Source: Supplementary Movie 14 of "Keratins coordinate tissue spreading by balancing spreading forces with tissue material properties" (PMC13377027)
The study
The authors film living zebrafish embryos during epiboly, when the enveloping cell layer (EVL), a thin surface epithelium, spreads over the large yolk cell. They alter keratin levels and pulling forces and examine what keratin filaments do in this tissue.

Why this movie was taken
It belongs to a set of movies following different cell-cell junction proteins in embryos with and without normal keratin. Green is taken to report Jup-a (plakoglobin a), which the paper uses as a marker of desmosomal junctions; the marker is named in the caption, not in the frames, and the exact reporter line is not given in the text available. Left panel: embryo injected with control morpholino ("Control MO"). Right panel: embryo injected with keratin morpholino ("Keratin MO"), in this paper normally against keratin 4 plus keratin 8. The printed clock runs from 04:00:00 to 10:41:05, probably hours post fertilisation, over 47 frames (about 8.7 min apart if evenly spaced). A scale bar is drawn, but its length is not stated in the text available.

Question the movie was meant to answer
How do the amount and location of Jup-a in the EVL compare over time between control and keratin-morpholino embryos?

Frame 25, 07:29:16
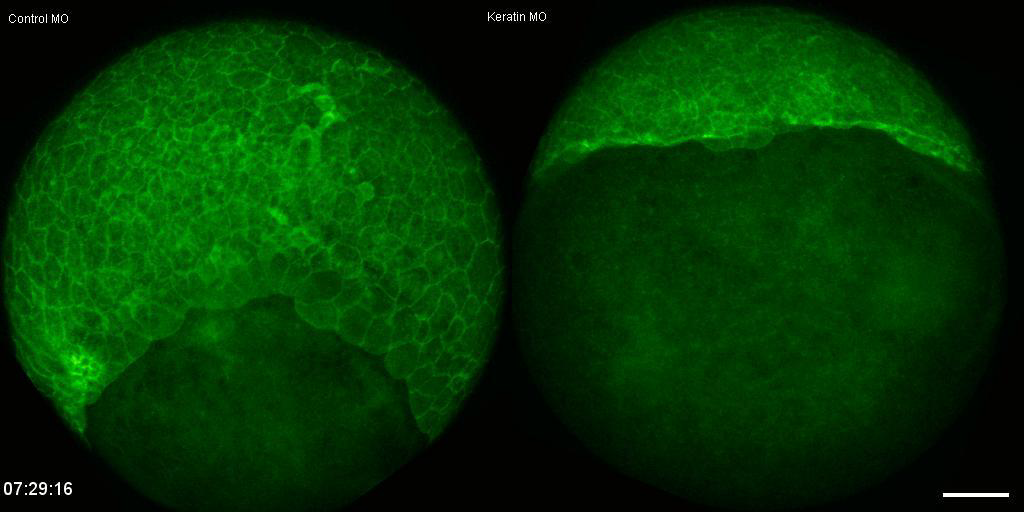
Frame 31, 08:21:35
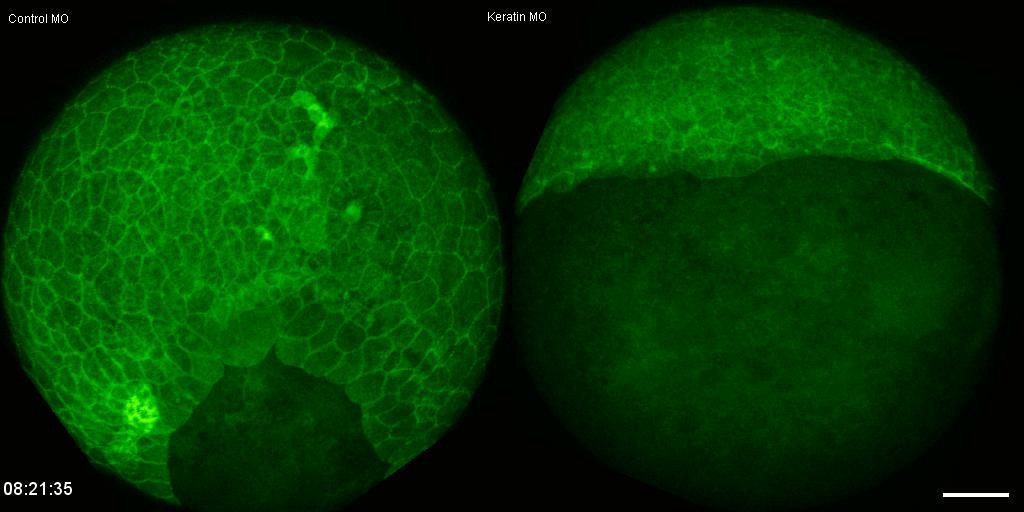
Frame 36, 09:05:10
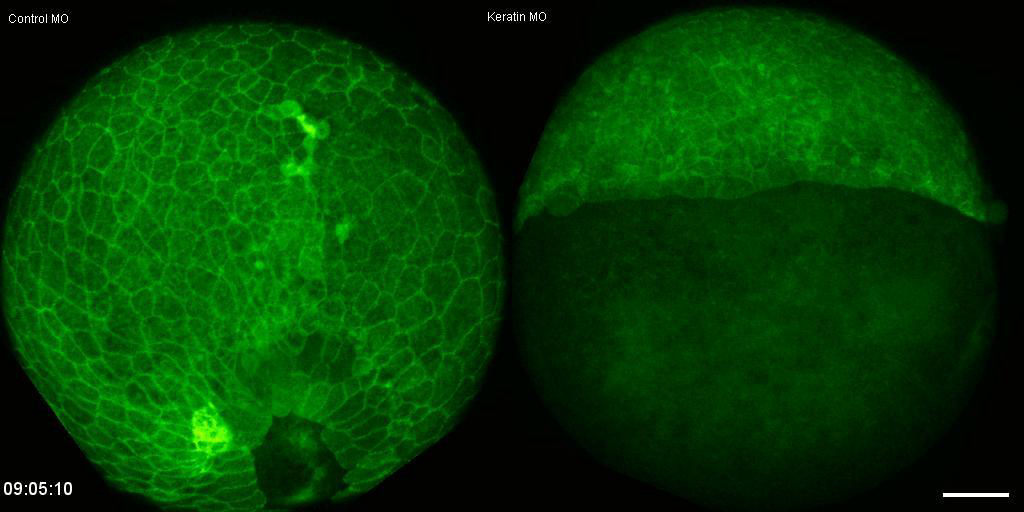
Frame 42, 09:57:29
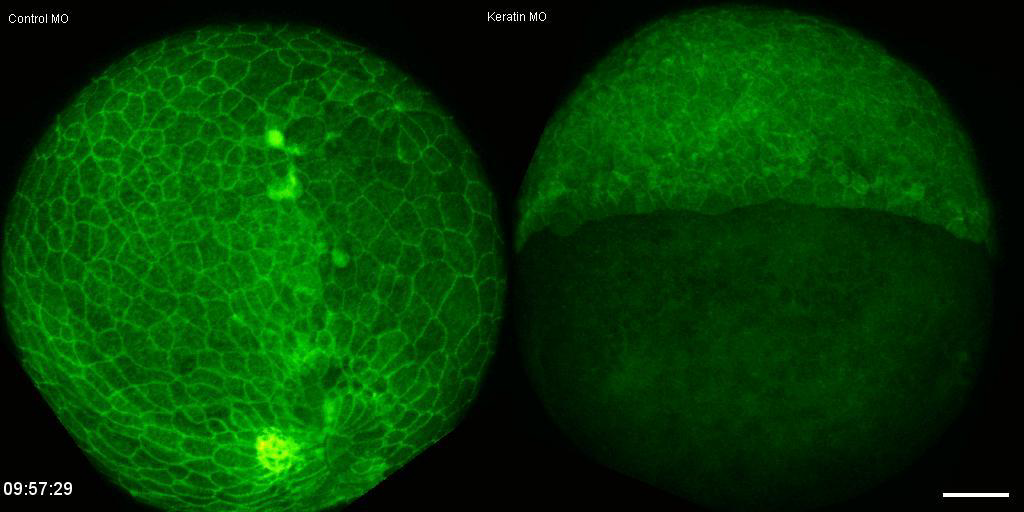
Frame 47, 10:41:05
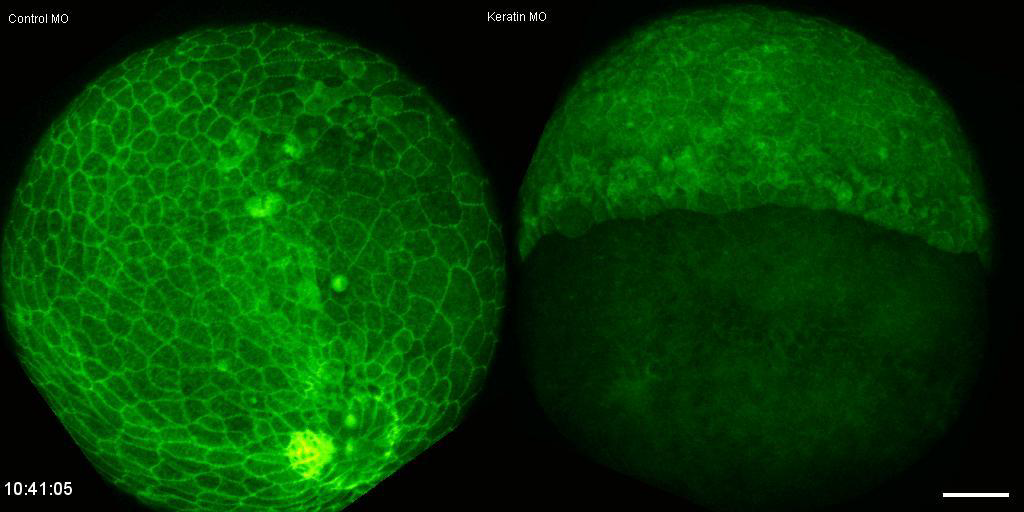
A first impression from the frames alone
EVL cells stretch toward the Jup-a cluster, not only toward the closing margin. Seen: from about 08:21, EVL cells on the cluster side become long and narrow, and many point at the cluster. EVL cells on the opposite flank at similar distance from the opening stay more polygonal. The stretch is still present at 10:41, well after closure. Known: dorsal forerunner cells, a likely identity for the cluster, constrict apically and keep contacts with the EVL and YSL. Inference: the cluster may act as a local tension focus that pulls neighbouring EVL cells into line, adding an off-centre pull to closure. Tilt and foreshortening near the limb could exaggerate the elongation.

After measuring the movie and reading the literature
Stretched surface cells point at closure, not cluster
In one control zebrafish embryo, most measured surface cells near a bright cell cluster line up better with the point where the sheet closes than with the cluster, and their apparent extra length comes largely from viewing a curved surface at an angle.

No test of force is possible here: there is no ablation, cut or lineage marker, and one embryo. What can be tested is geometry.

As the enveloping layer seals the vegetal pole, cells beside the bright Jup-a cluster look drawn out. The first reader proposed that the cluster pulls on them. But the cluster rides just behind the margin, so a cell pointing at the closing hole usually also points at the cluster.

I fitted a sphere to the outline, segmented EVL cells, lifted shapes onto the sphere and compared long axes with both targets, using cells near the cluster for which the targets lie over 30 degrees apart. Closure was the better target in 80 of 121 cell-frames over frames 31-47, and 56 of 79 over frames 34-45. Mean alignment in frames 34-45 was 0.10 to the cluster and 0.55 to closure, and 0.05 and 0.62 without curvature correction. A structure tensor without segmentation agreed, weakly in frame 34 and clearly from frame 36. Left free, the best focus fell on the seam in frames 39 and 42, between cluster and opening in 34 and 36, and past the seam in 45 and 47.

Against my reading: 41 of 121 favoured the cluster, frames 28 and 47 tied in the first test, frame 36 was 12 of 22, and in frame 31 aspect ratio rose toward the cluster (rho -0.43, n=25). In the other six frames it did not. A weak early pull is not excluded.

The excess length is largely perspective: pooled aspect ratios are 1.77 versus 1.64 raw and 1.56 on both sides when corrected, although single-frame values often stay higher on the cluster side. The opposite rim also has long cells fanning into the slit. What survives is stronger closure alignment on the cluster side (0.26 versus 0.02), persisting after sealing while stretch falls. The opposite side is cropped, and a faster dorsal margin would suffice if the cluster marks dorsal, which is inferred.

No other opened movie shows closure with such a cluster. The paper reports elongation along the spreading axis (Fig. 4A,B) and uses Jup-a only for intensity (Supplementary Fig. 3E). Late elongation near the leading edge is stated in PMC13139408. Forerunner cells dragged by the EVL, with matching long axes, are in PMC8460252, the reverse of the proposed pull. I score it low.

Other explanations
1) Cluster is a local tension focus: for, 41 of 121 discriminating cell-frames, the f31 distance trend, near-ties at f28, f36 and f47, best focus between cluster and opening in f34-36; against, the tests above. About 8% as the main cause of alignment.
2) Dorsal-side difference (faster dorsal margin, axial elongation or convergence beneath) as the cause of the stronger alignment on the cluster side: consistent with the asymmetry, but dorsal identity is inferred and there is no second embryo. About 50% for that asymmetry only.
3) Imaging: the straight lower edges look like corners of a rotated camera field (slopes about perpendicular; rotated fields are plain), so the opposite vegetal side is unseen beyond about 0.8 rad, and large cells there may be over-split. Explains much of the length difference; about 30% for the residual alignment asymmetry, since a segmentation-free measure also sees it.
4) Surface shift after closure: patches near the seam move right about 40 px over f39-47, the cluster about 65 px; this moves positions, not same-frame angles.

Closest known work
PMC8460252 (opened in part), nearest: DFCs keep apical attachments and are dragged vegetally by EVL/YSL; its Fig. 3 supplement 1 reports DFC long axes mirroring neighbouring EVL cells at 75% epiboly. Same: aligned EVL cells beside DFCs. Differs: the pull runs from EVL to DFC, and the stage is earlier.
PMC13139408 (opened in part): states that appreciable EVL elongation occurs only late in epiboly and close to the leading edge, and that the dorsal edge advances faster. Same: timing and place. Differs: model paper citing earlier work, no cluster.
PMC13377027 (source, opened): AV elongation of control EVL.
PMC5730563 (opened): no EVL side comparison in passages read. PMC8481280 (abstract opening only): gastrulation strain maps.
Left as new: only a one-embryo side difference in alignment.

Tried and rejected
First watershed over-split large cells; replaced by edge merging. Fixed closure point replaced by per-frame seam estimates by eye (f45 and f47 uncertain). Checked sphere fit (rms about 1 px from f28), radius 1.0-1.2x and no correction, structure tensor, patch drift, AR against distance to cluster. Cluster core saturates from f31 and was excluded. Azimuthal map over-stretches cells near the limb, so cells with low surface height were dropped.

